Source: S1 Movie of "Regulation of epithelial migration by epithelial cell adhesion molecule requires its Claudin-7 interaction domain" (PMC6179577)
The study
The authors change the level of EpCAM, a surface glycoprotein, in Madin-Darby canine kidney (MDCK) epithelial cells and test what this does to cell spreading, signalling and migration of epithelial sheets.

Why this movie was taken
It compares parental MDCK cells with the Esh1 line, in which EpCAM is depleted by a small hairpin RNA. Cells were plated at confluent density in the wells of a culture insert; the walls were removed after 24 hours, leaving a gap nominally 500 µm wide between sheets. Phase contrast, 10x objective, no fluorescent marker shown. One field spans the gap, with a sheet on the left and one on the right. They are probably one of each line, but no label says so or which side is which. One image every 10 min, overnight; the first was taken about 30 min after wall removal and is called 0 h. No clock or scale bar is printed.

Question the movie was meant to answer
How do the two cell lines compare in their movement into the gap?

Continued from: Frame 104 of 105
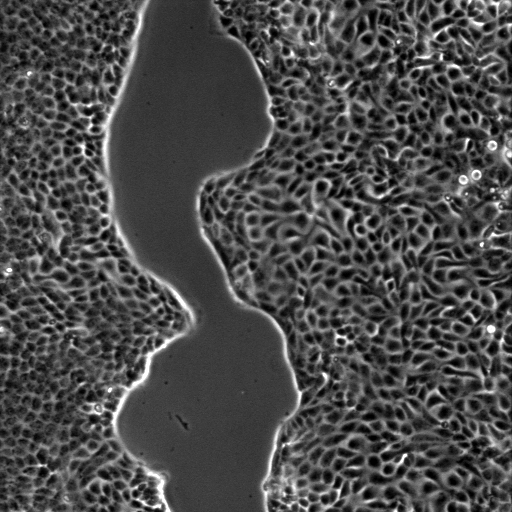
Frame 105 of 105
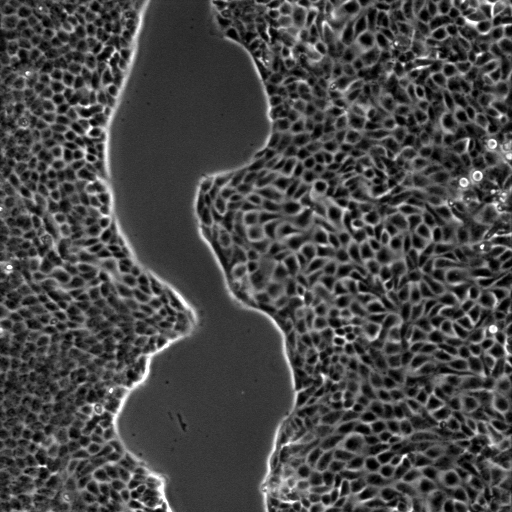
The right sheet is relaxing the shear inside it while both fronts only creep. In these 10 minutes the left projection and the right shoulder tip and recesses each gain at most about a quarter of a cell width, and bright bodies riding deep in the right sheet barely shift, so the uneven streaming noted last time has largely paused. The tight curls beside that stream open into looser streaks, as expected if their bending came from shear. Lower down, narrow cells still converge on the seam, and one bends around it, so local strain persists there.

The movie ends with the sheets still apart, about two cell widths, or roughly 40 µm, at the closest point. The right sheet advanced broadly; the left mostly held its edge, with local projections. In other systems EpCAM loss raises myosin activity, and in one carcinoma line it speeds cohesive spreading [PMC11696905], so the faster right sheet could be Esh1. That is a guess: extra contractility could also restrain an edge, and seeding density could contribute.

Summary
MDCK sheets are held together by cell junctions. At a free edge, marginal cells protrude and grip the substrate while followers crawl and pull through those junctions. Both sheets kept the line of the removed wall at 0 h and moved little until about 1 h 40 min. The right sheet then pushed out separate bulges, which widened into a broad front by about 5 h 40 min (frame 35). Cells many rows behind moved gapward in places early on, and strongly by 7–9 h. From about 12 h this supply came in pulses, with compaction, stretching and curling of cells between rear and front. Cells of the right sheet in view rose from roughly 220 to 670, yet average area per cell hardly changed. Inflow from outside the field supplied roughly three fifths of the newly covered area, and added cells, probably from division, the rest; lasting spreading contributed little. The left sheet of slightly smaller, packed cells largely held its edge and advanced through local projections, one of which grew persistently from about 12.5 h. At 17 h 20 min (frame 105) the gap remained open, about two cell widths (40 µm) at its narrowest.

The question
The movie answers partly. One sheet clearly outpaces the other: taking the gap as 500 µm, the right margin advanced on average roughly 260 µm and the left roughly 85 µm, about threefold. The difference is evident in frame 42, persists in frames 71 and 92, and is largest in frame 105. The right advances broadly, the left locally. Genotype is not shown. Other work links EpCAM loss to more ERK and myosin activity [PMC7563481], and myosin can power traction as well as restrain an edge. The authors describe a companion movie in which a second depleted line, Esh2, outruns its control; one sheet there is also about twice as fast as the other. The faster right sheet is therefore probably Esh1, but this remains inference. They also describe EpCAM-overexpressing lines as faster, so speed alone is no signature of loss. One field, without matched density, cannot establish cause.

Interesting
1. The right sheet's deep notch moves forward between two projections from about 5 h 40 min to the end without closing (frames 35–105), and after frame 68 it deepens relative to the shoulder from about two to five cell widths. Edge tension alone may not close such recesses while their flanks keep moving. Observation sure, mechanism uncertain. Test: image myosin and cut the notch edge by laser.

2. Behind the right shoulder, gapward movement comes in pulses: cells midway surge ahead of the tip's pace (frames 84–88), then cells further back surge while the middle slows (frames 88–92). Curls and bright convergence points form and often disperse within 20–40 minutes where fast and slow cells adjoin. They could be buckling by compaction or shear, local contraction or extrusion. Sure of the uneven flow, moderately sure of its link to curls. Bright bodies riding on the sheet sometimes slide against the cells, so they are poor tracers. Test: combine velocity mapping and traction microscopy with junction, myosin and death reporters.

3. Left-sheet cells sometimes drift gapward behind a stalled margin (frames 35 and 68), while one projection keeps growing. Crowding against a restraining edge, with a rare group breaking through, could explain this. Fairly sure of the pattern, unsure of the cause. Test: vary seeding density, block division, or mildly inhibit myosin.

